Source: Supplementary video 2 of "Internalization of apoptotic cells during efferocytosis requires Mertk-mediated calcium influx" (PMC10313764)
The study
The authors ask what calcium inside phagocytes does during efferocytosis, the uptake of apoptotic cells. They use mouse macrophages and beads coated with phosphatidylserine (PS), 6-8 µm across, as stand-ins for apoptotic cells.

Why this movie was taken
To follow activity of the GTPase Rac1 in live J774A.1 macrophages (mouse cell line) expressing the FRET biosensor Raichu-Rac1. Left column: control (Ctrl). Right column: cells pretreated for 30 min with 5 µM BAPTA-AM, which chelates intracellular calcium. Top row: processed FRET ratio (acceptor/donor), colour bar from dark blue (low) to green (high Rac1 activity). Bottom row: the same FRET image blended with DIC, where beads appear as round, refractile spheres. The FRET images were thresholded and combined with an edge-detection mask, so display processing affects where signal is shown. Asterisks mark the PS bead to follow in each column. Confocal time-lapse, stated as every 5 s for 20 min, begun immediately after beads were added; no clock is printed, and the clip may not cover the whole period. Scale bar 10 µm.

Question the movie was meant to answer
Where and when is Rac1 active as a macrophage interacts with a PS bead, and does chelating intracellular calcium make any difference?

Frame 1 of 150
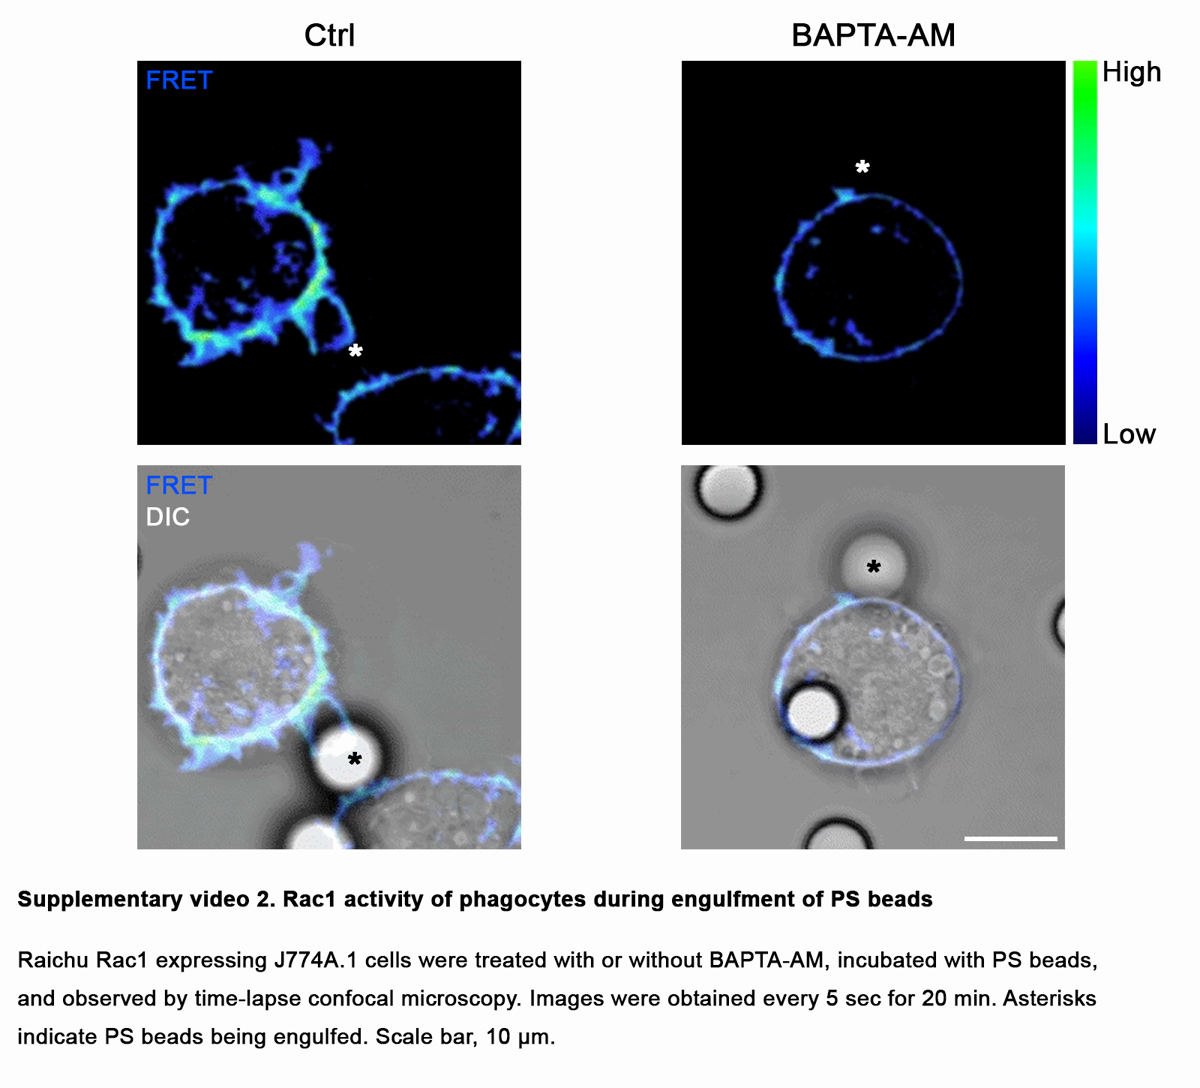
A macrophage clears apoptotic cells by recognising phosphatidylserine on their surface. In other work, its PS receptors and bridging molecules signal through exchange factors such as ELMO-DOCK180 to load Rac1 with GTP; Rac1 then drives WAVE-Arp2/3 actin branching, which pushes membrane around the target as a phagocytic cup. Raichu-Rac1 reports the balance of Rac1 activation and inactivation. BAPTA-AM buffers calcium inside the cell, so the comparison asks whether Rac1 activation or cup building needs calcium.

The control macrophage is already engaging its bead: two thin extensions reach from its cortex to the bead, carrying low to moderate Rac1 activity, while the cortex at their base is among its most active regions. Rac1 is also active in ruffles and spikes elsewhere, including a protrusion away from the bead, so activity is not confined to contact. A neighbouring macrophage lies against the same bead.

The BAPTA-treated macrophage is rounder and smoother, with a thin, mostly low-activity rim. Its bead appears to touch the surface, yet only a small projection rises beside it. Another bead overlaps the cell, but whether it is internalised is unclear. Calcium chelation may have quieted the cortex before contact, though one cell per condition cannot establish that, and the edge mask may hide weak or cytosolic signal.

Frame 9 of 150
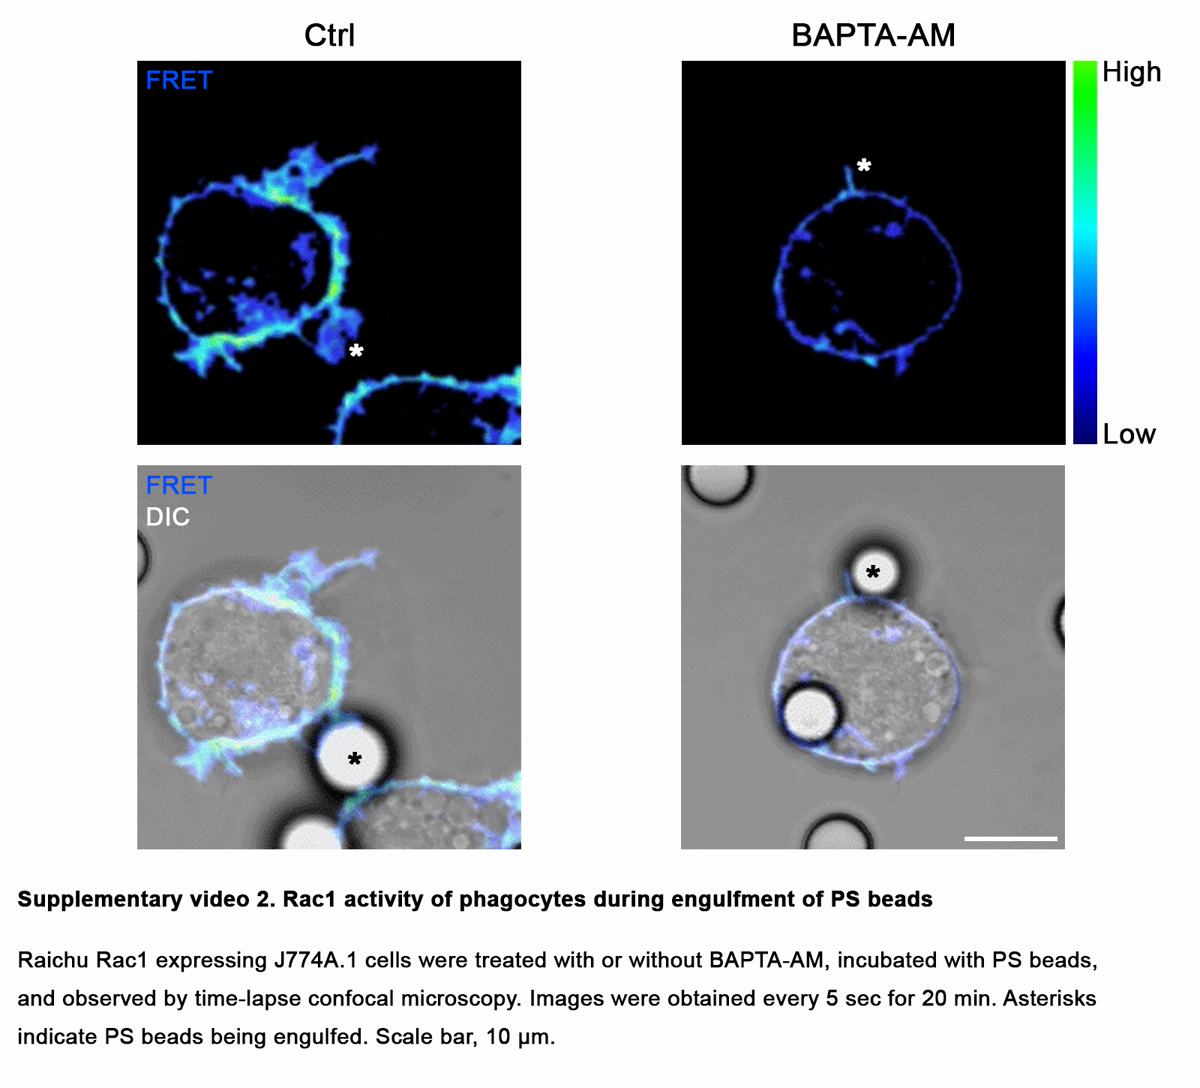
The control macrophage is spreading membrane over its bead: within the first few frames the space between the two extensions fills with a continuous, low-activity sheet that overlaps the bead's near side and persists. The extensions were therefore probably edges of one flap cut by the optical section, although a sheet moving into focus or the edge mask could also fill the gap. Rac1 is most active not in the sheet but in the cortex behind it, which bulges outward on the bead-facing flank while the opposite edge draws in slightly. Branched actin there may be feeding the advance. Ruffles away from the bead also keep folding and lengthening, so this is still a generally active cell.

The BAPTA-treated macrophage extends one thin finger along one side of its bead, with modest activity at its base, and a small spike elsewhere. Calcium chelation therefore has not abolished protrusion, but no broad sheet or two-sided cup has formed. The bead has come into focus, probably settling against the cell, so contact may be more recent here.

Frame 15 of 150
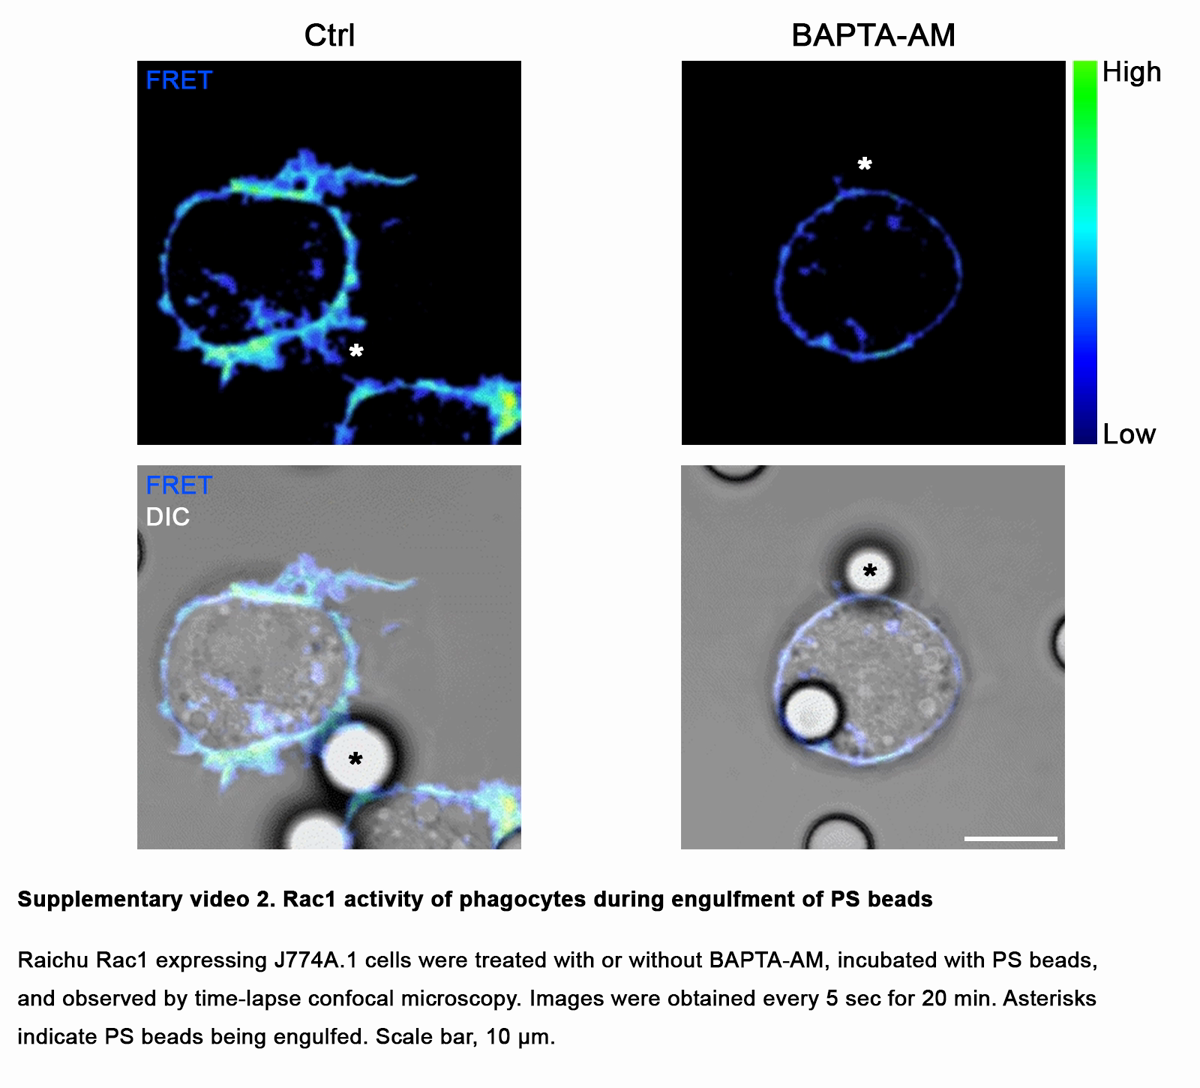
The control macrophage has not yet turned its first sheet into a closed cup. The membrane over the bead thins, gaps open in it and its reach shortens, leaving a ragged remnant and a short, moderately active stub at the bead's near side. The sheet may be retracting as actin disassembles, or curving out of the optical section around the bead. Meanwhile the bead-facing flank briefly throws out a ruffle that subsides, and its Rac1 activity falls from high to moderate as the cell body shifts slightly toward the bead. Strong activity now sits in ruffles away from the bead, which weakens my idea that a sustained Rac1 zone behind the sheet feeds its advance. The neighbour also raises Rac1 activity far from the bead.

The BAPTA-treated macrophage loses its finger within a few frames, leaving only a speck beside the bead, and its other spike disappears too. Its rim stays mostly low in activity although the bead remains against it. Calcium chelation thus still permits protrusion here, but probably not its maintenance or widening into a cup.

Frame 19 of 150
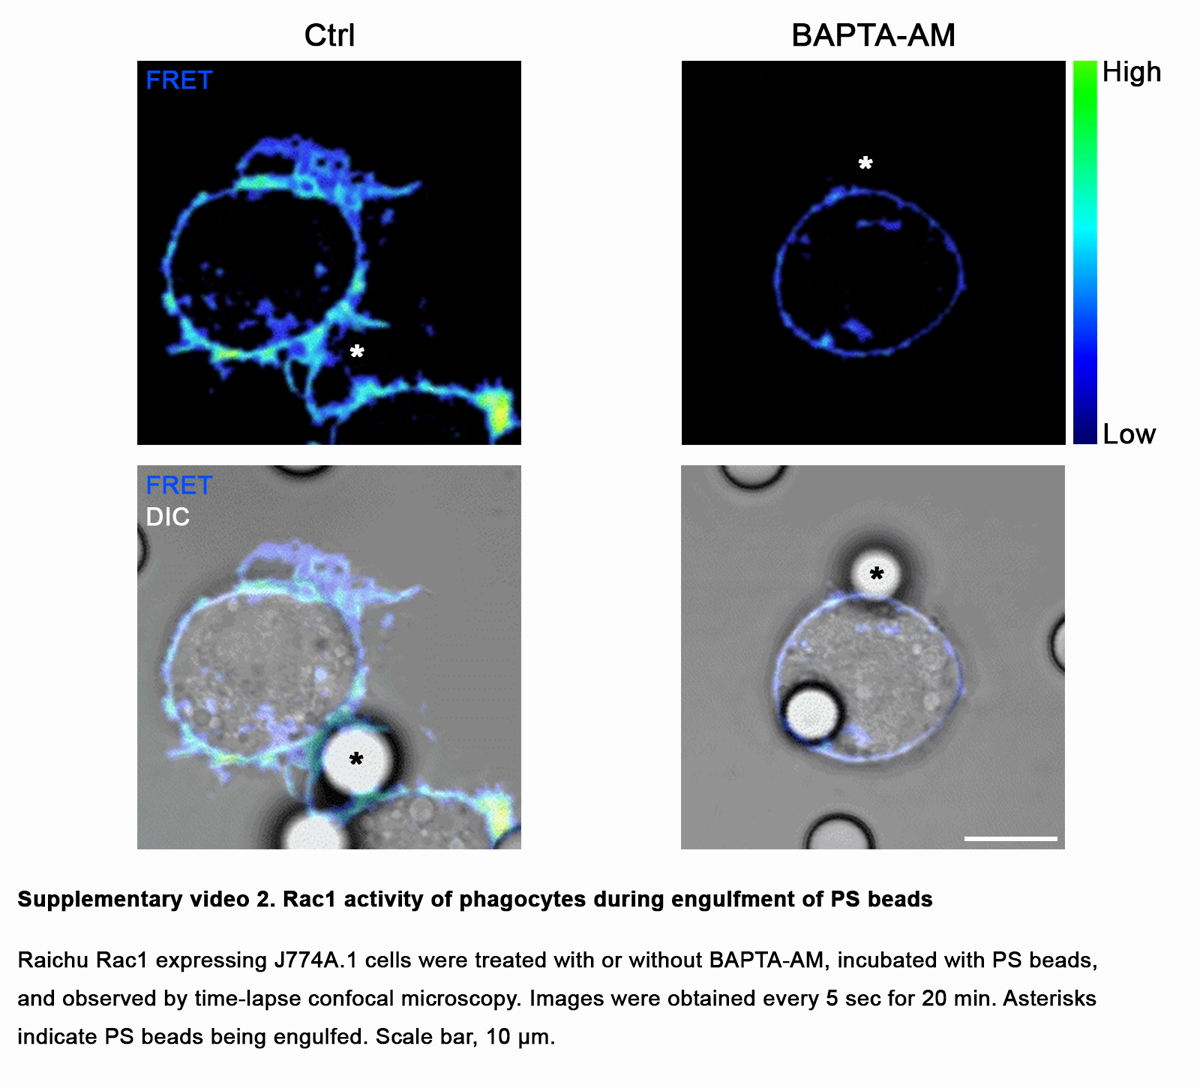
The control macrophage renews its grip on the bead rather than abandoning it. The near-side stub lengthens into a spike, while the ragged remnant on the other flank condenses, then sends thin, looping strands along the bead until they appear to meet the neighbouring macrophage's edge. Rac1 activity is moderate in the strands and their thickened base, consistent with renewed actin-driven extension on both sides of the bead. The neighbour also extends processes here, so part of this apparent rim may be its own, and a closed cup cannot be inferred. Away from the bead, a ruffle opens into a broad, low-activity veil above a more active base, so Rac1 output still is not reserved for the target.

The BAPTA-treated macrophage makes only a brief, tiny projection beside its bead, which shifts slightly along the surface without sinking in. Rac1 activity in its far-side cortex falls from modest to low. Contact persists without a cup, fitting weak protrusive drive under calcium chelation, although poor bead adhesion could contribute.

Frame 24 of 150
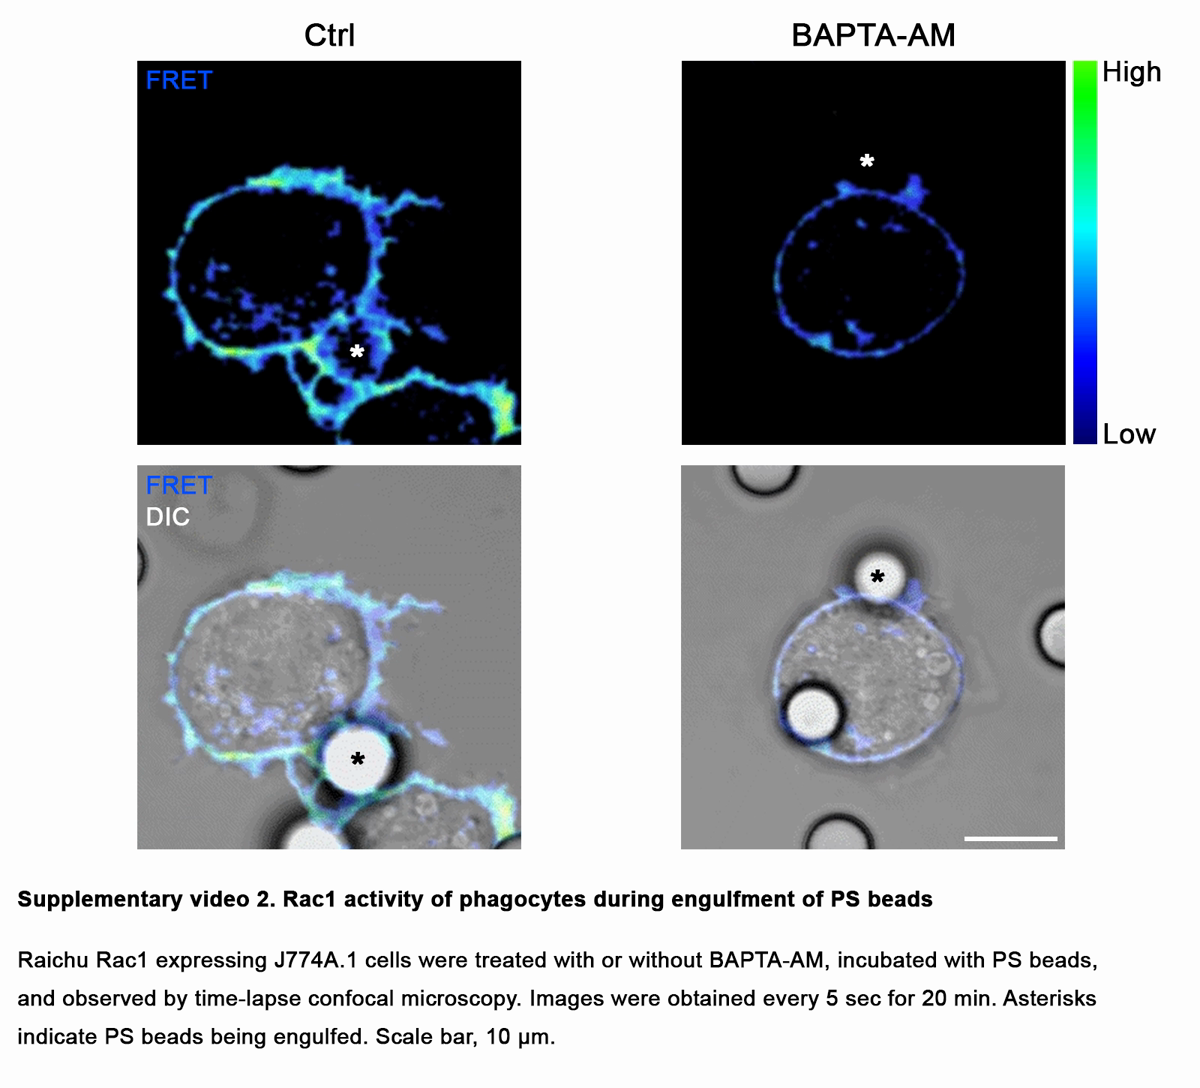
The control macrophage is now wrapping its bead: within a few frames membrane fills in along both flanks and forms a nearly continuous, patchy ring matching the bead's outline. Rac1 activity is graded, low to moderate in the ring and highest at its base, where the cortex meets the bead. This partly revives the idea of an active zone behind the advancing membrane, with branched actin probably pushing the arms outward. The bead has not moved into the cell, and the neighbour's edge completes part of the rim, so closure is unproven. Meanwhile the veil away from the bead folds back onto the cortex, compacting into a moderately to highly active band; overlapping membrane there could favour detection.

The BAPTA-treated macrophage raises small projections on both sides of its bead, one broadening into a wedge, though Rac1 activity stays low. My earlier suggestion that protrusions cannot widen under calcium chelation is therefore too strong; a shallow cup may be starting, but it remains far from enclosing the bead.

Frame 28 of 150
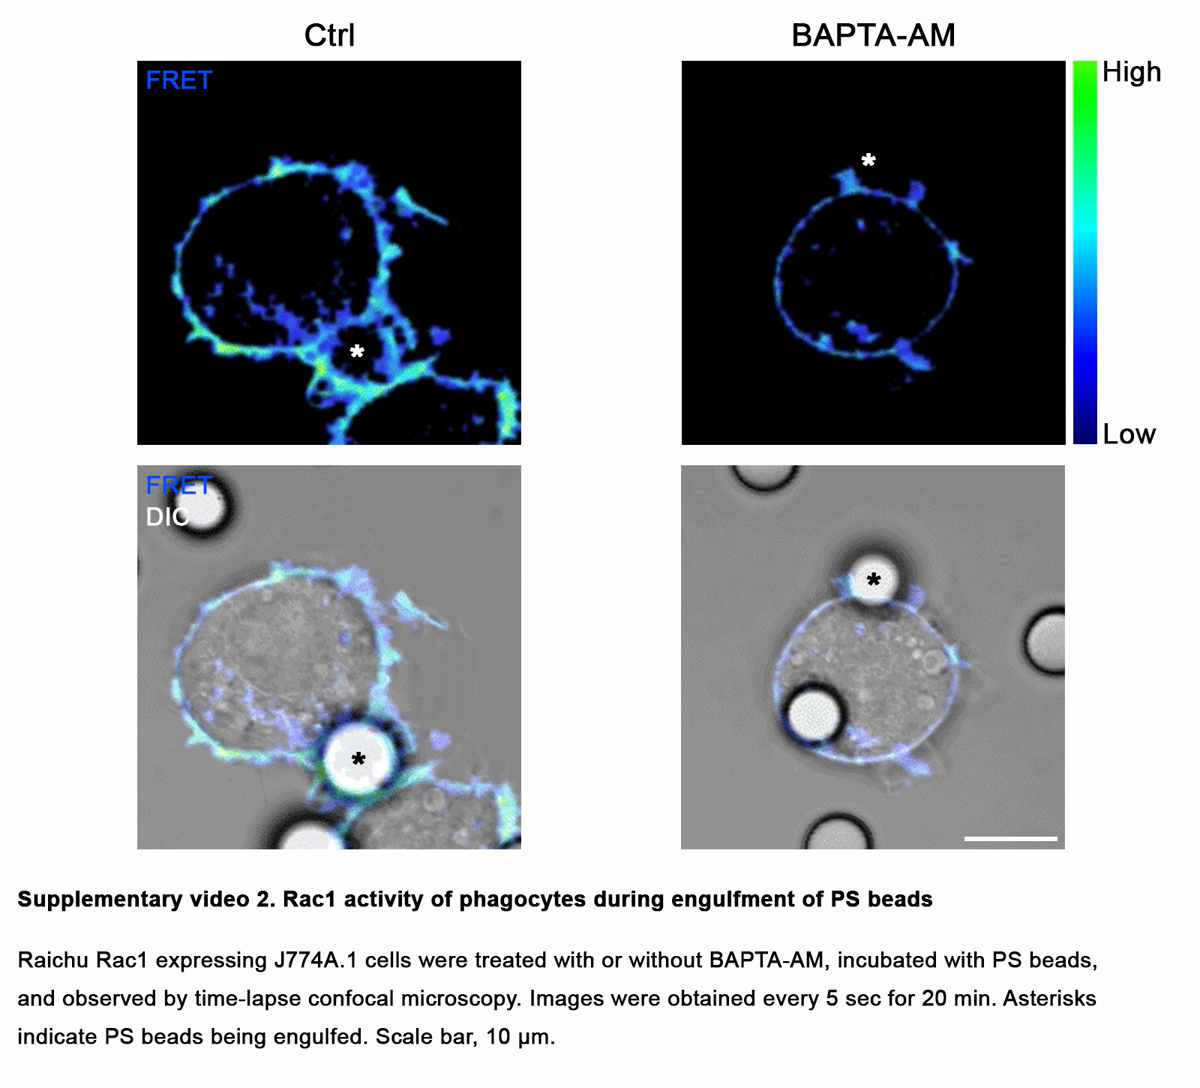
The control macrophage is consolidating its cup: the arm on the bead's outer flank thickens into a continuous band with moderate Rac1 activity, while the looped processes between the macrophage and its neighbour draw in against the bead. The strongest activity near the bead fades at the cup base and appears farther along the arm, as if Rac1 activation, and probably actin branching, travels with the advancing membrane; the neighbour's contribution there still cannot be separated. The bead has not moved inward. Away from it, the active folded band thins back to cortex, so that ruffle was transient.

The BAPTA-treated macrophage keeps projections on both sides of its bead, but unevenly: one thickens and rises to modest Rac1 activity while the other shrinks to a knob. It also extends a spike and a small flap elsewhere. Calcium chelation thus leaves some Rac1-associated protrusion, without enclosure. DIC shows faint folds with little displayed signal, so this cell is less smooth than I first described, and the mask probably hides thin membrane.

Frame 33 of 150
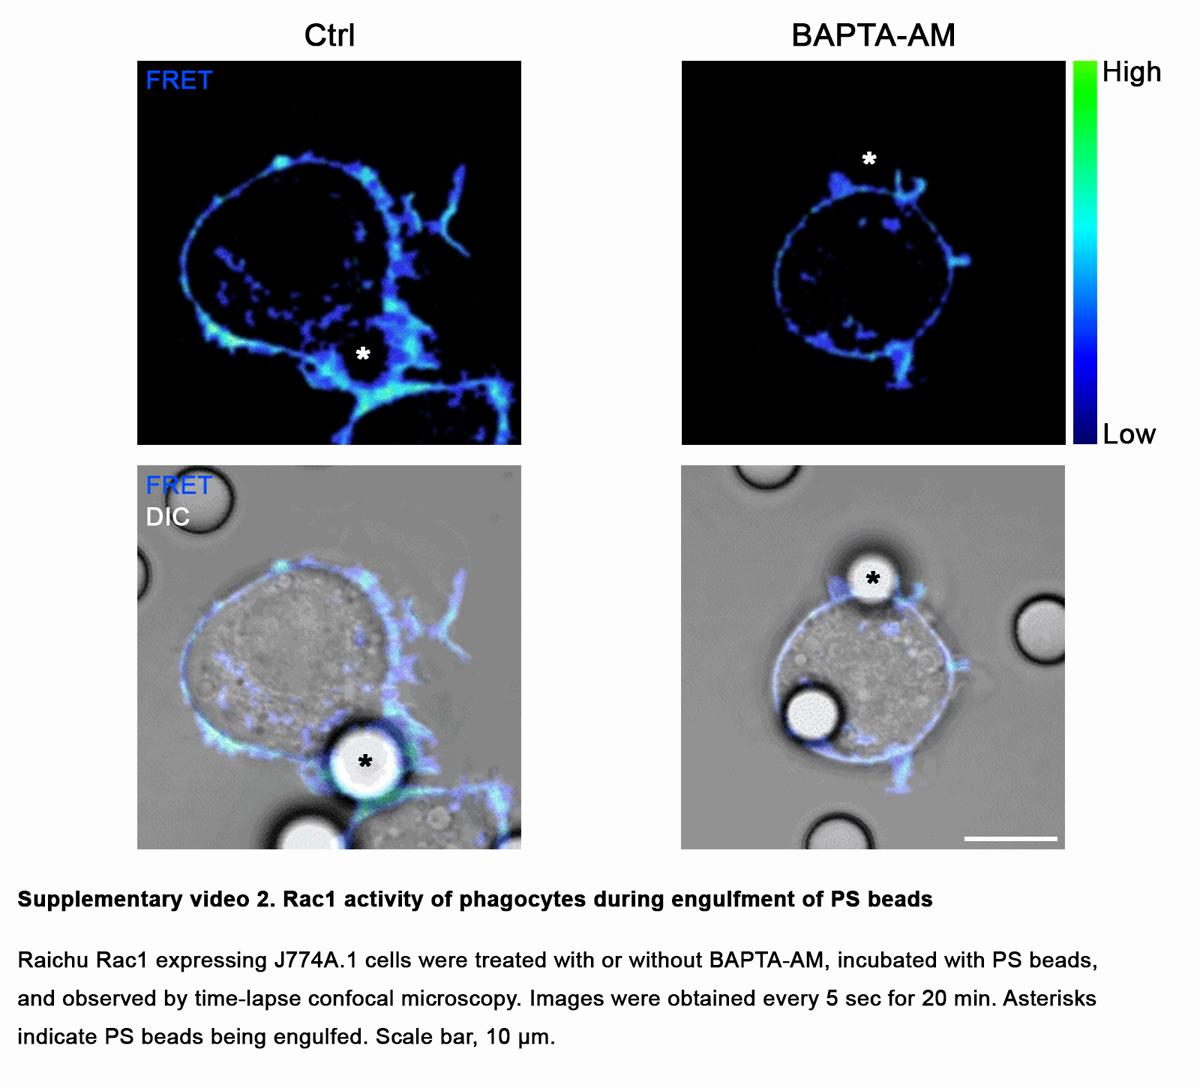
The control macrophage is thickening its cup, and Rac1 stays active there while the rest of its cortex dims. The band on the bead's outer flank broadens into a wide, ragged patch with outward-pointing ruffles, so its actin is probably pushing membrane outward as well as around the bead. Activity in the cup holds nearly steady as the cortex opposite the bead falls by about a quarter; the neighbour dims at the same moment, so part of that fall is probably shared by the whole image rather than Rac1 inactivation. The ruffled patch carries only low to moderate activity, and the strongest signal at the bead lies where the cup meets the neighbour, where overlapping membranes could explain it. That weakens my suggestion of Rac1 activation travelling along the arm. On the opposite flank the looped process collapses into a low-activity fold. The bead shifts slightly with the cell but is not drawn in, while a distant spike branches into a long, forked process.

The BAPTA-treated macrophage still remodels membrane beside its bead without advancing around it: one projection flattens at low activity, and the other forks into a hooked spike with modest activity. Processes away from the bead also lengthen, so calcium chelation seems to leave local, thin protrusions possible but not a sustained cup.

